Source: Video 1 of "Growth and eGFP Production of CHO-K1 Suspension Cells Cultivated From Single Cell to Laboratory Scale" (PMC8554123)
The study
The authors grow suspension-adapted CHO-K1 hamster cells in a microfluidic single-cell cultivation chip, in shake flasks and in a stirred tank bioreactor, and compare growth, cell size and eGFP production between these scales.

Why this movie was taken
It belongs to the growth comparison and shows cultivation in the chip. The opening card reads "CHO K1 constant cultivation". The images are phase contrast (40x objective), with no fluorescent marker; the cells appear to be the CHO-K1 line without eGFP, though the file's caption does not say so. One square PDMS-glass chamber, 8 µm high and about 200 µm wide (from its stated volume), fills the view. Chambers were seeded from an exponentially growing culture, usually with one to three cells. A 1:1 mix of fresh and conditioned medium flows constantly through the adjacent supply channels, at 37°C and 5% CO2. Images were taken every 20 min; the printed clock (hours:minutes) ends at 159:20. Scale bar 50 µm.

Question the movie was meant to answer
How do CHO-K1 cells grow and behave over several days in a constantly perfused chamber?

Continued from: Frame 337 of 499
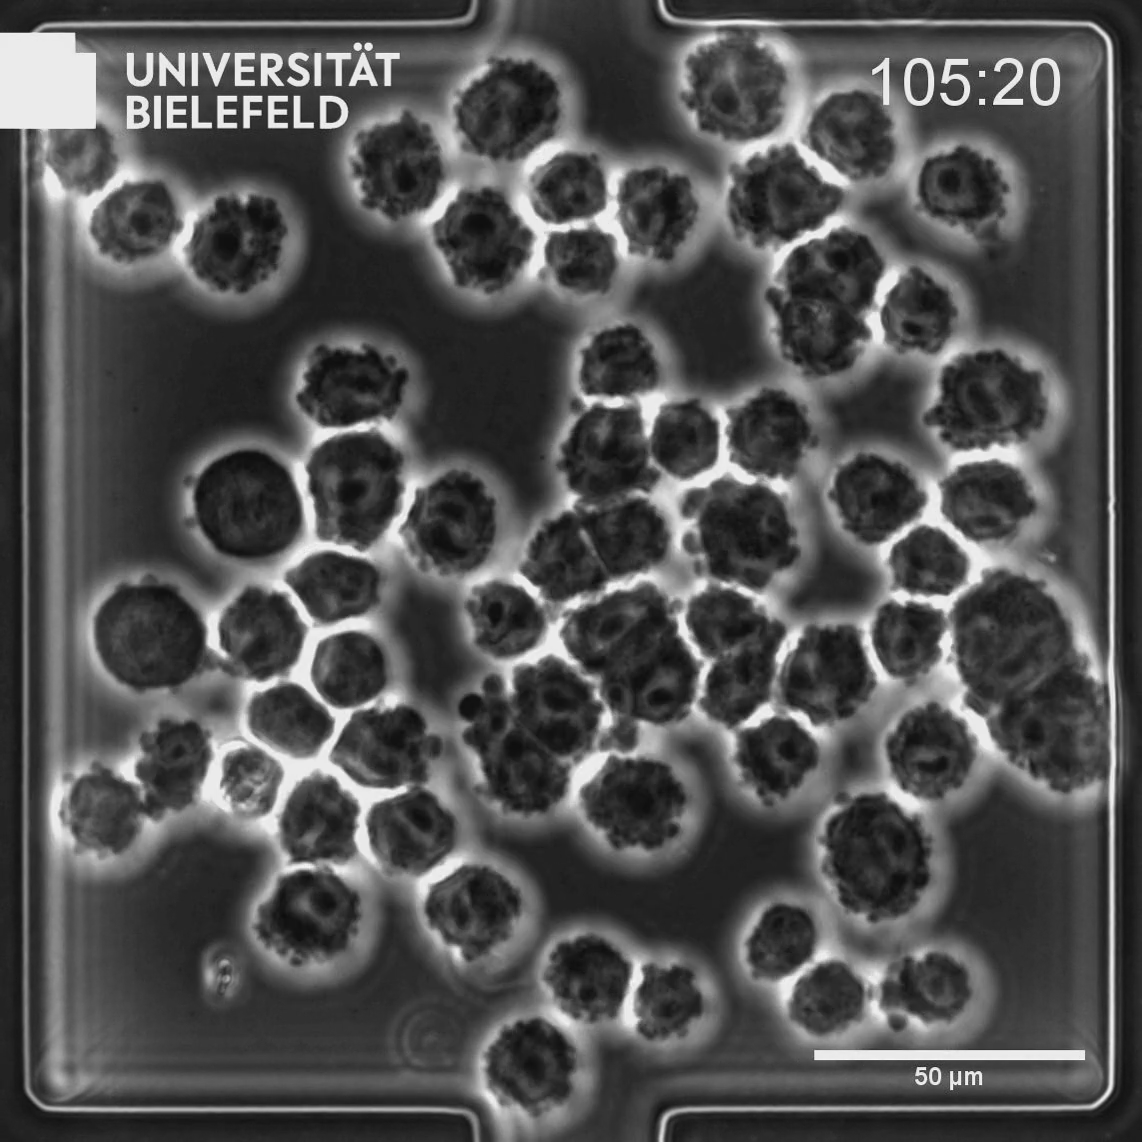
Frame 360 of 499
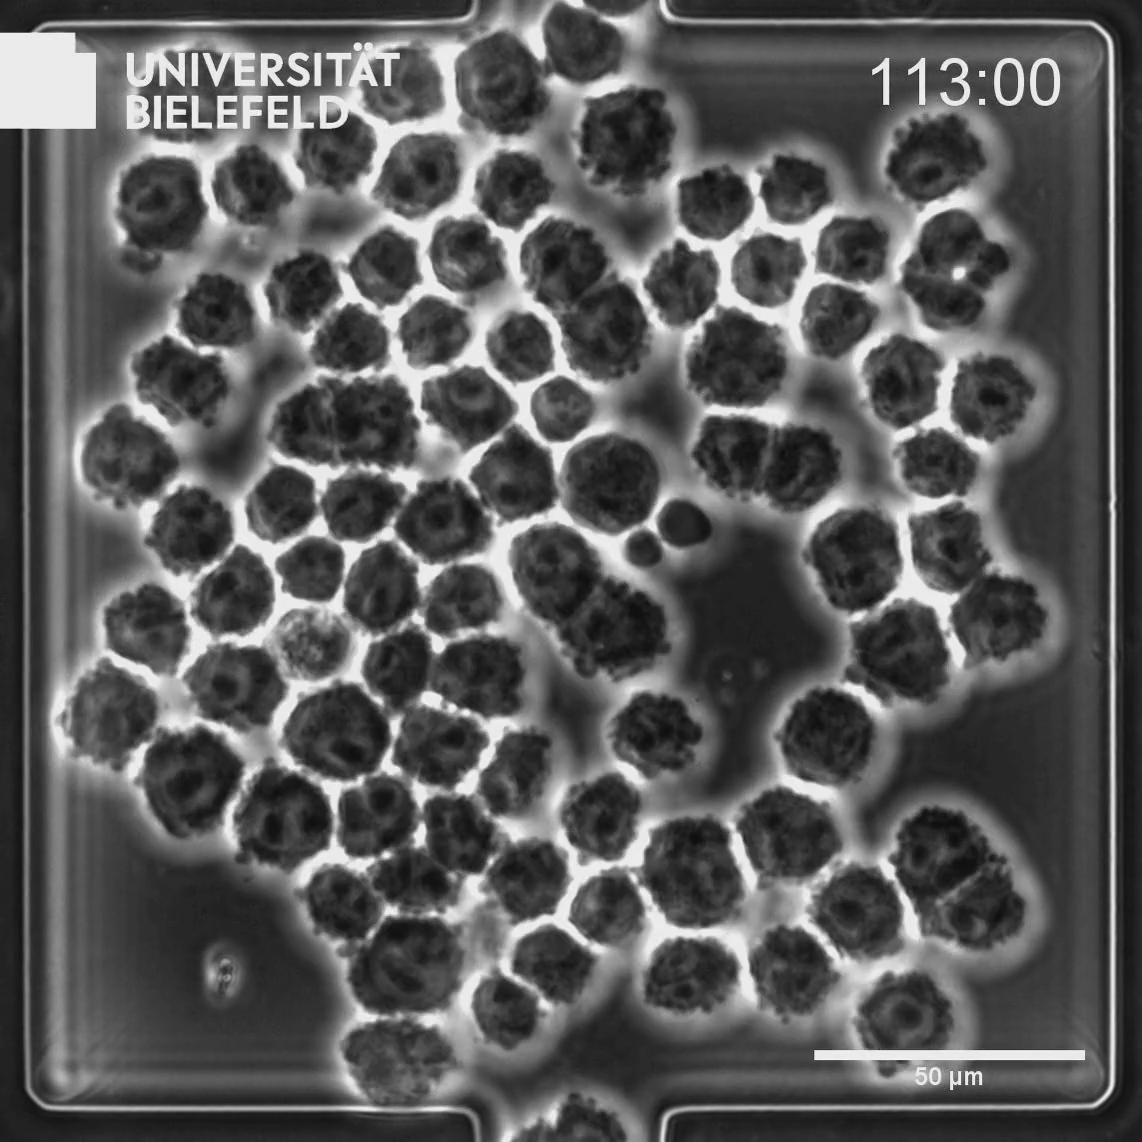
The clone keeps proliferating and now forms a loose one-layer sheet of about 85 cells, up from 65 in under 8 h. That is a doubling in roughly 19 h, although cells in both openings may be entering or leaving, so the 22 h estimate did not mark the start of steady slowing. Large, smooth, probably mitotic cells keep appearing, with about four at 108:00. Gaps still open and close.

Two oversized cells, each holding several nucleus-like areas and pressed together with a visible boundary at 109:20, rounded up separately to about 22 and 24 µm by 110:20. One had become two cells by 111:00 and the other by 111:40. This pair was therefore adhering, not fused, and its probably polyploid members can still divide, though the larger stayed rounded for over an hour.

The refractile cell remains the clearest death, becoming paler, granular and about 14 µm wide, probably as its membrane loses integrity and dense contents leak out. Another cell budded smooth lobes between 108:40 and 111:40; by 112:00 two bodies lay free beside its now smooth, rounded outline. They are probably the 6 and 9 µm bodies seen now, shed blebs of a stressed cell that has not clearly divided.

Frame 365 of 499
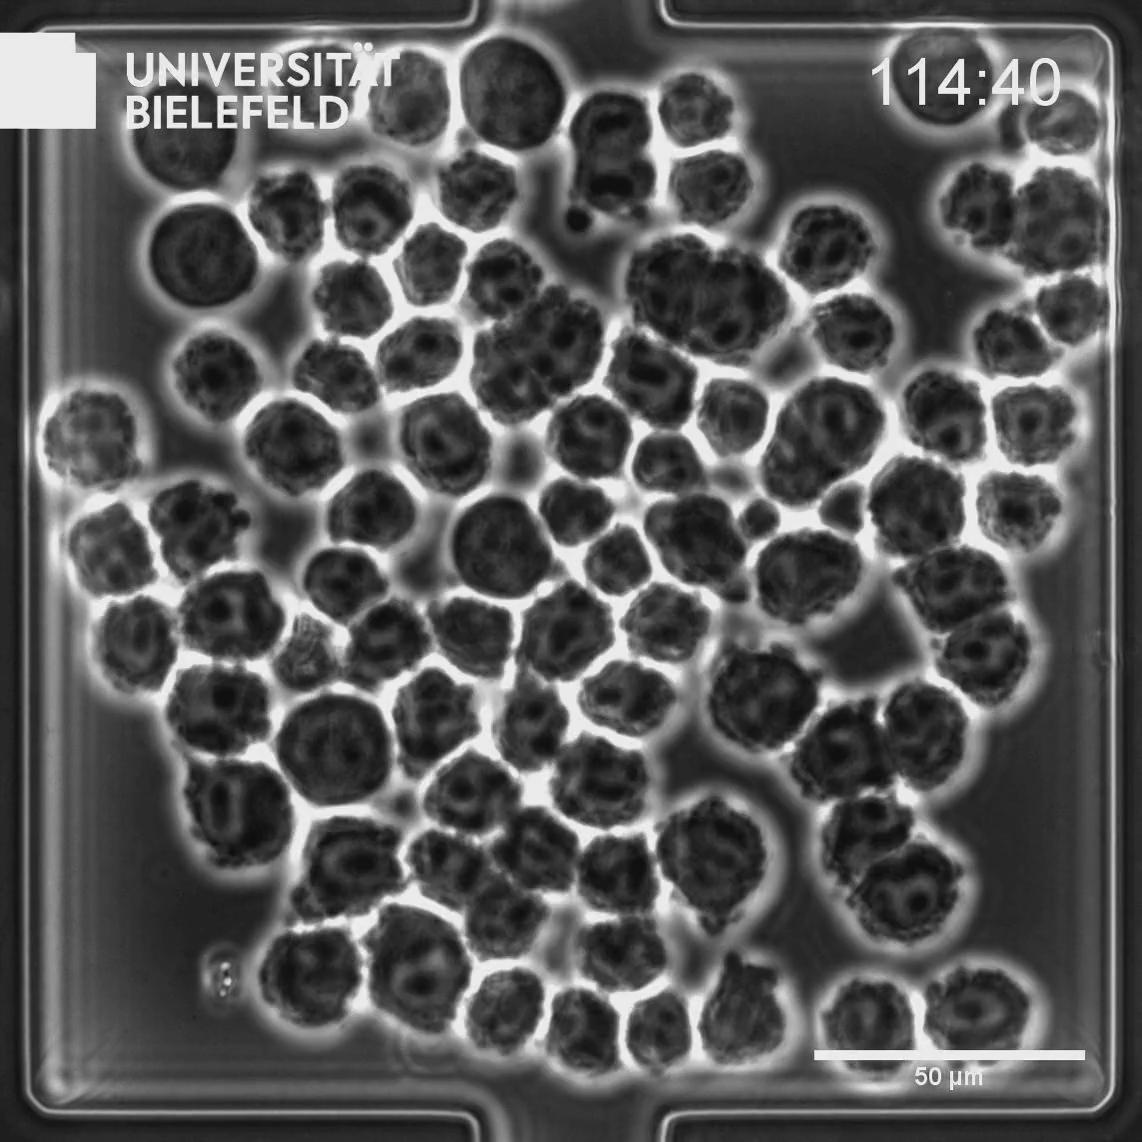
The clone is passing several cells through mitosis at almost the same time. About six large cells, each roughly 19 to 21 µm wide, now have smooth outlines and uniform granular interiors, against about two before. The cell near the upper-left corner was still blebbing at 114:00 but smooth by 114:20, so rounding can take under 20 min. Edges softened across the field too, so a focus shift may exaggerate the count.

Below one opening, a cell that was rough at 114:00 and smooth at 114:20 is now elongated and waisted, with a dark mass toward each end. It is probably in cytokinesis: chromosomes have separated and an actomyosin ring is pinching the middle.

Cell number stays near 85 to 90, too short a window for a rate, and both openings have emptied, so cells may have entered or left. The dead cell has shrunk to about 11 µm. The two small smooth bodies probably persist, showing no regrowth, as expected of fragments. Neighbours still rearrange within 20 min.

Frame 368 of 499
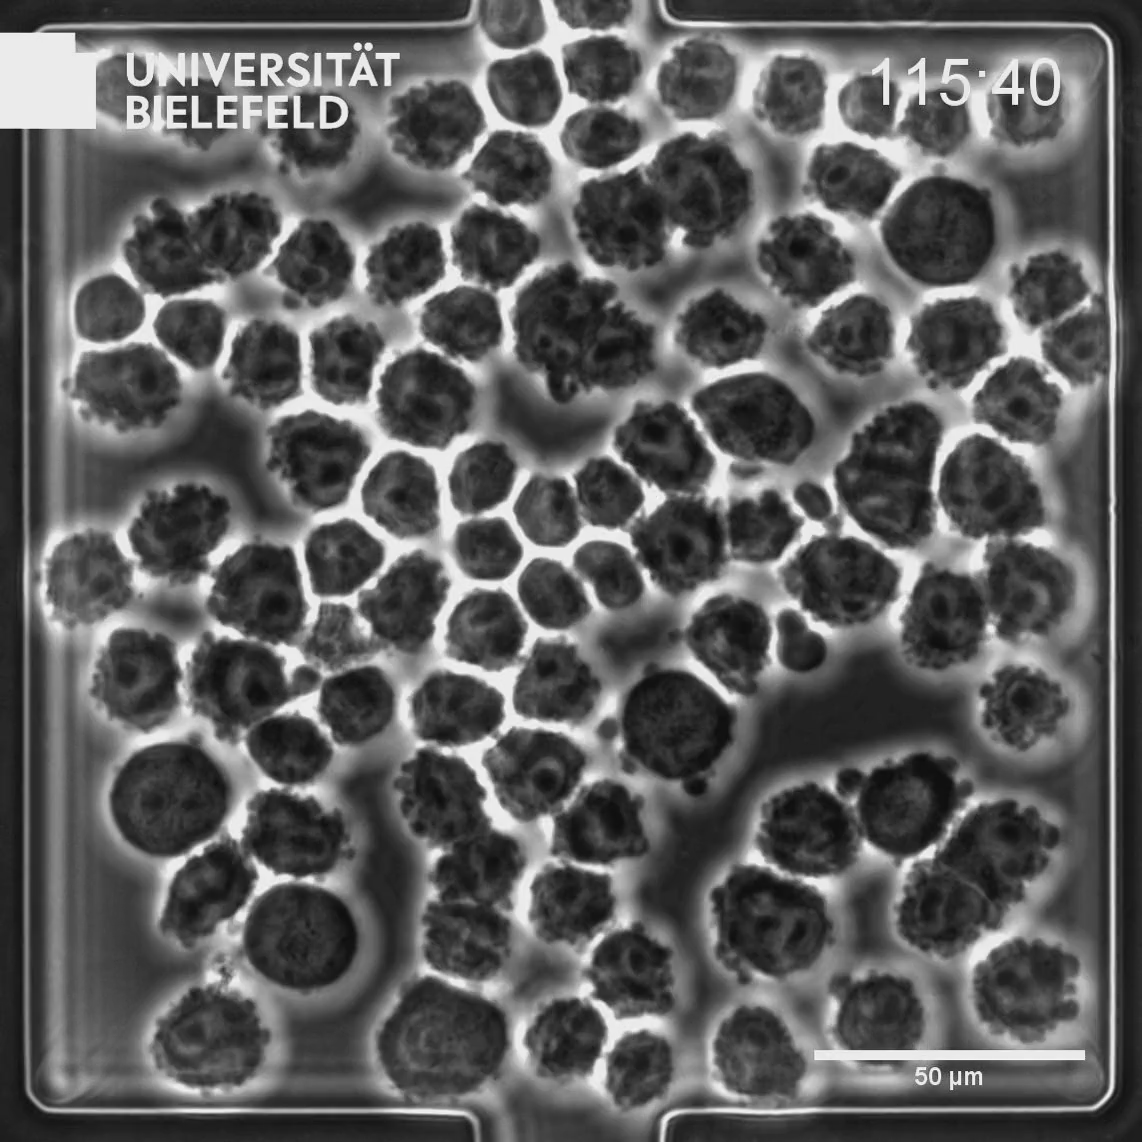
The clone has carried a wave of mitosis through to division: at least four of the large smooth cells or the waisted one have given way to pairs of small daughters. The waisted cell had separated by 115:00, as had the round cell beside it and another low in the sheet. The round cell near the left wall was whole at 115:00 and two cells by 115:20, so cleavage fits inside one 20 min interval. This supports true mitotic rounding rather than focus alone in the last note.

The daughters, about 12 to 14 µm wide, are smooth and pack with flattened faces, notably in a central group, while older neighbours carry prominent blebs. Early daughters may have a different cortical tension.

More cells are replacing those that divided: one bordering the right-hand gap lost most of its blebs between 115:20 and 115:40. Cell number is now about 95, although some cells have appeared in the upper opening. The dead cell stays pale and granular.

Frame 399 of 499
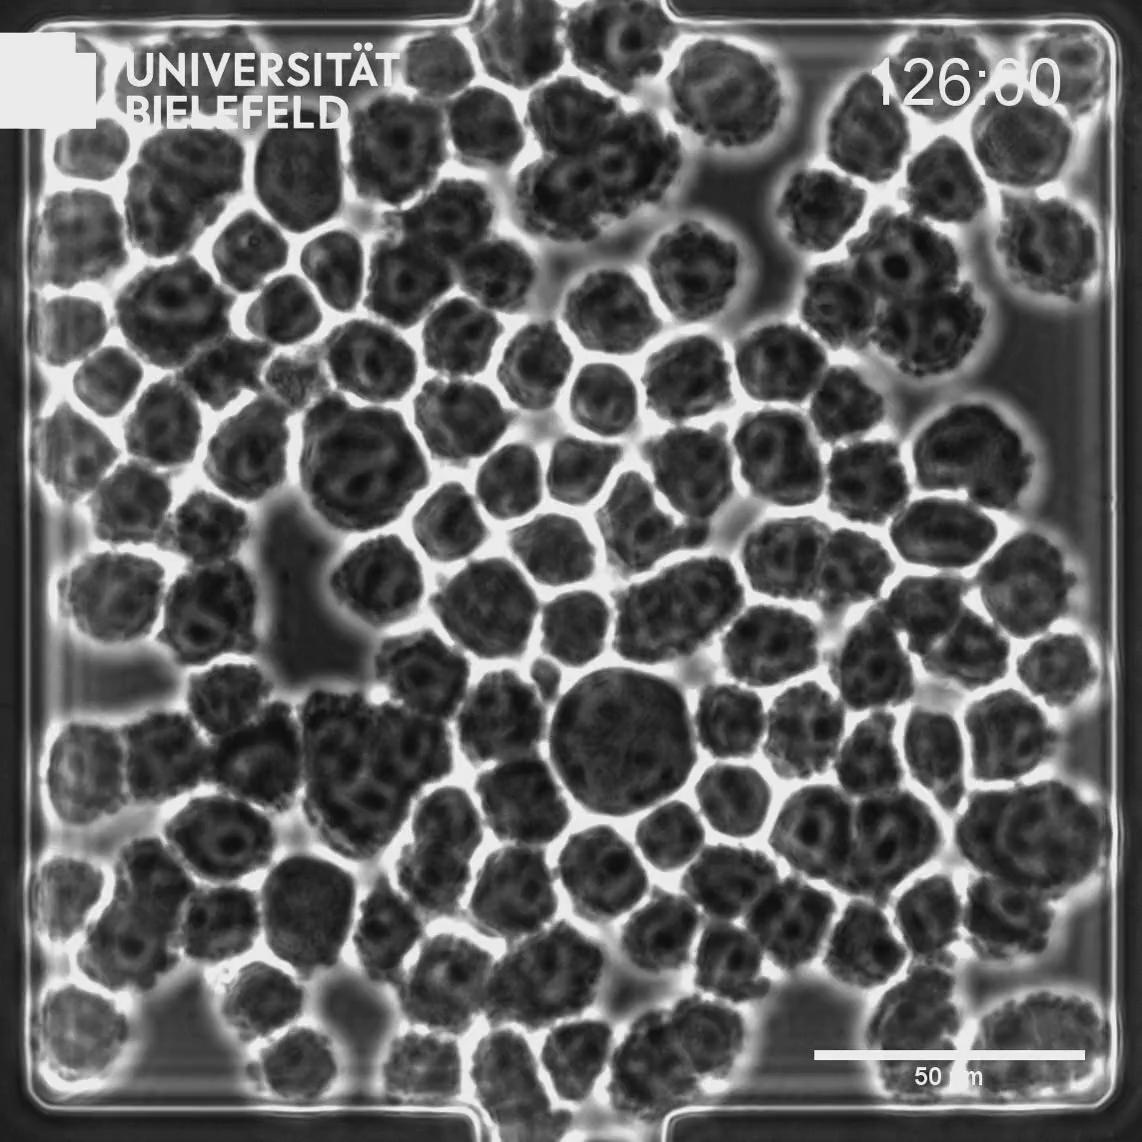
The clone is still dividing, with about 120 cells against roughly 95 ten hours ago, but the mitotic wave has passed. Only a few large, smooth cells, up to about four, are evident at a time, and many small, probably recently born cells pack with flattened faces. The implied doubling time, about 30 h, is slower than before. However, a cohort in early cycle, traffic through the openings and uncertain boundaries could all contribute, so nutrient limitation is not shown. Gaps still open and close as neighbours rearrange, although most of the floor is now covered.

One rounded cell below the centre is about 24 µm wide, as large as the giants that divided near 111 h. It has been smooth and round since at least 125:00 and is still whole, so its mitosis has already lasted about an hour. It was probably made polyploid by an earlier failed cytokinesis or by fusion. A rough body nearby shows several nucleus-like spots, but it could still be a tight cluster. The pale dead cell persists without widespread death around it.

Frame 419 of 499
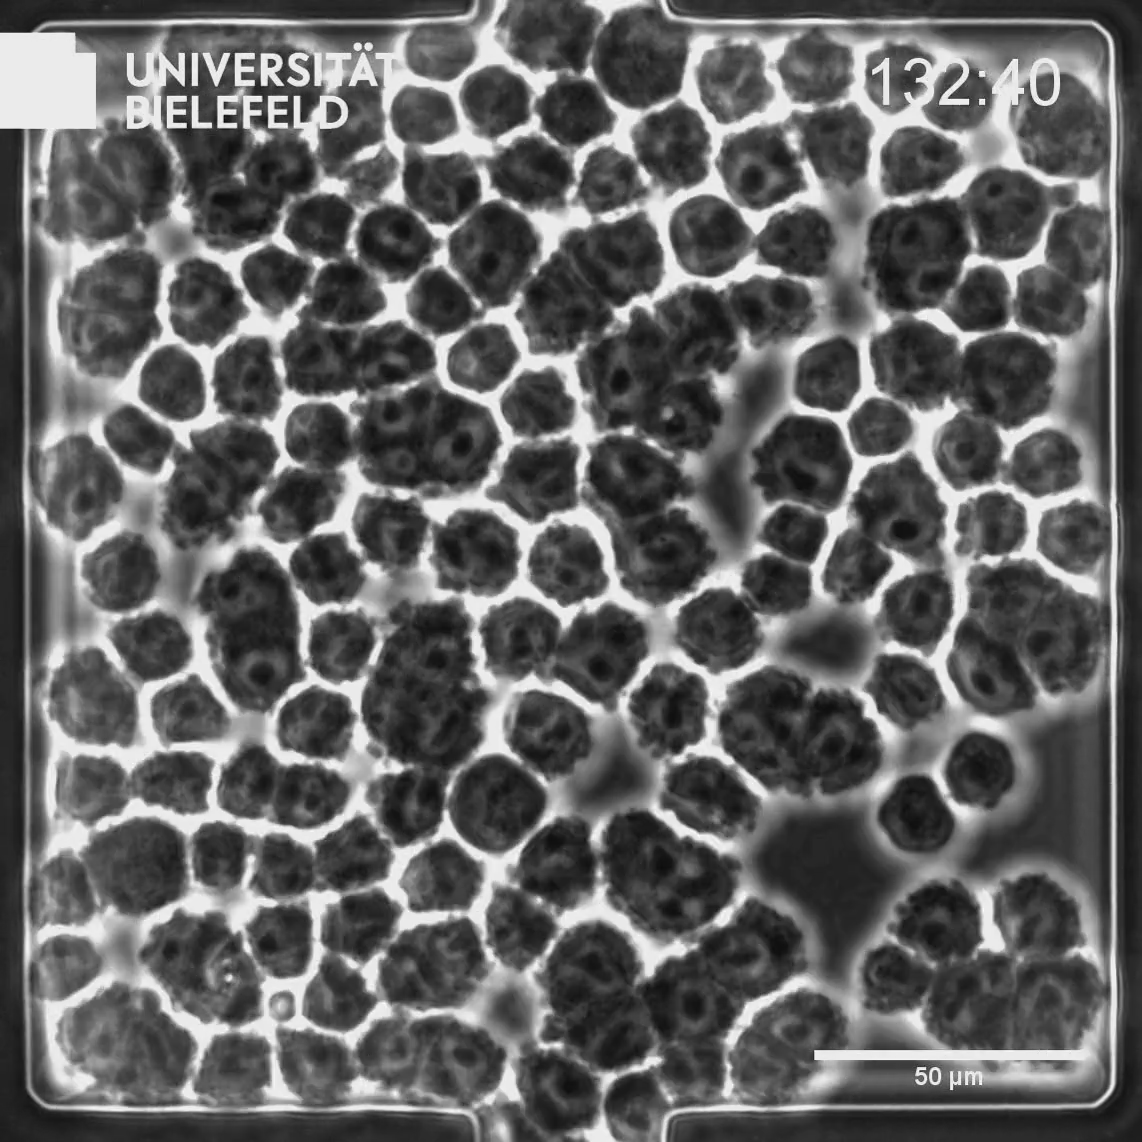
The clone keeps growing slowly, reaching roughly 140 cells. From about 120, that again implies a doubling near 30 h, although traffic through both openings makes the rate uncertain.

Giant cells probably complete division as well as enter it. The rounded giant below the centre was replaced between 126:00 and 126:20 by smaller smooth cells about 15 to 18 µm wide. Two more, each about 22 µm, one left of centre and one beside the side wall, were smooth by 127:00 and had been replaced by groups of smooth, smaller cells by 127:40. At least two daughters each are likely. Three cannot be excluded, because neighbours shift between images; HeLa cells squeezed under 3 to 7 µm ceilings often make three or more daughters [PMC3382600].

Many small cells that were smooth and polygonal have been replaced by, or become, bleb-edged ones. This fits daughters regaining a blebbing cortex as they progress, though focus may contribute. Several bodies about 30 µm long hold two or more nucleus-like areas, some without a clear boundary. Multinucleate cells and tight clusters both remain possible.

The sheet nearly closed around 128:20, then a large gap opened along the right side, so crowding has not locked cells in place. Widespread death is still absent.

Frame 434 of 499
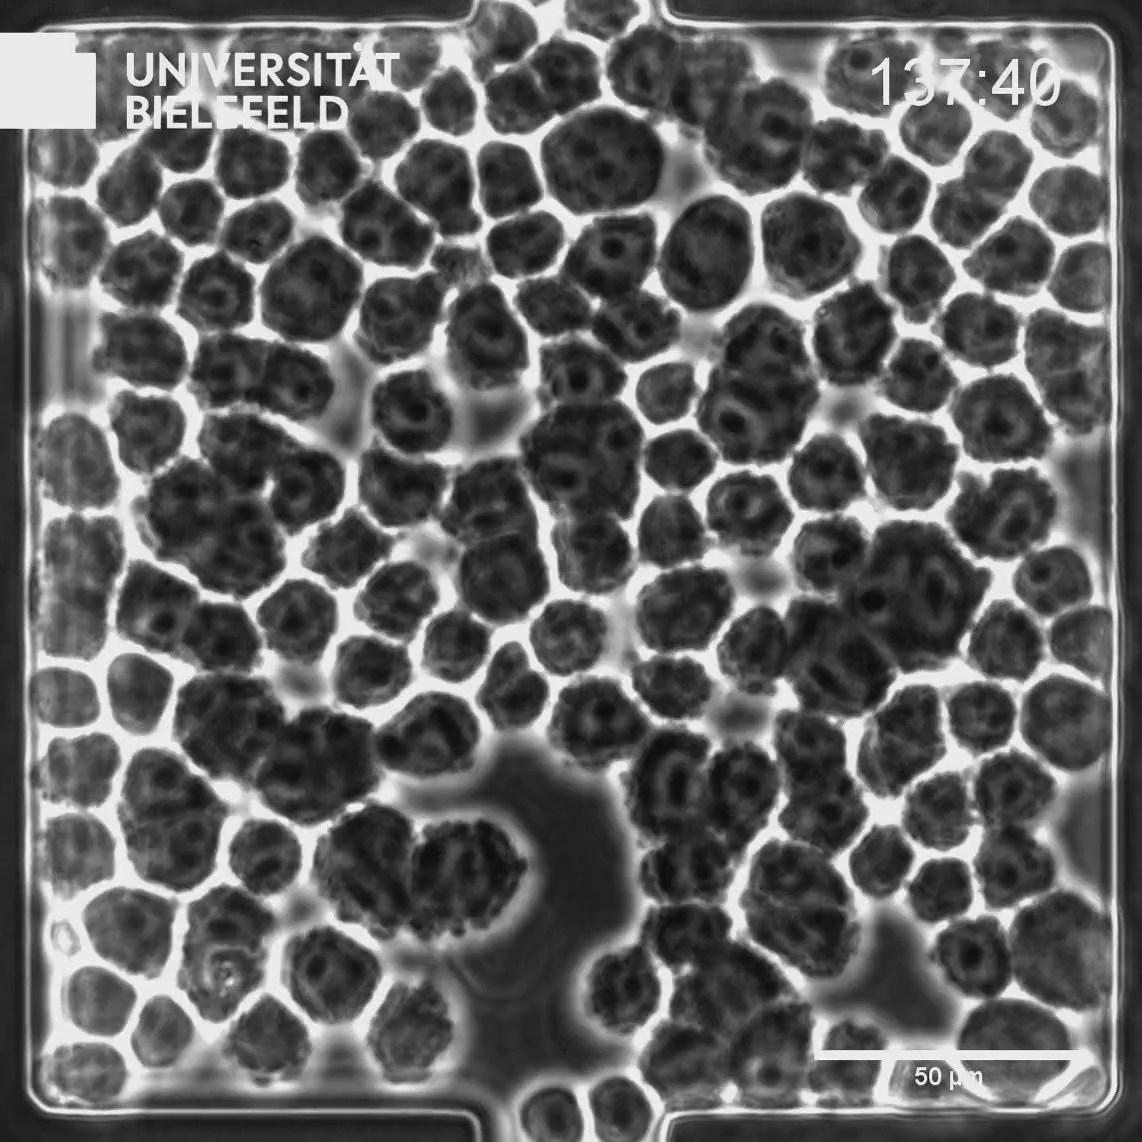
The clone is still dividing, but the chamber no longer gains cells clearly: about 140 remain, although even a 30 h doubling would add some 15 in five hours. Export probably explains part of this. A gap has opened onto the lower opening, where two small cells now sit, though their direction of travel is unseen. In similar chambers, randomly moving CHO-K1 cells left through the openings and cut the apparent colony growth rate to roughly half the single-cell rate [PMC9995442]. Cell count inside therefore no longer measures growth reliably, and slower cycling could contribute.

Several large, smooth, probably mitotic cells, about 19 to 20 µm wide, appear between 135:20 and 136:40, so crowding has not blocked mitotic entry. Gaps close and reopen elsewhere within an hour, showing a mobile, weakly adherent sheet.

Some large bodies show a straight internal boundary, favouring tightly pressed cells. Others, including one about 25 µm wide with several nucleus-like areas, could still be multinucleate. The refractile body near the wall, present since the start, stays fixed while cells slide across it, so it is surface-bound debris rather than a vacuole inside one cell. Death remains rare.

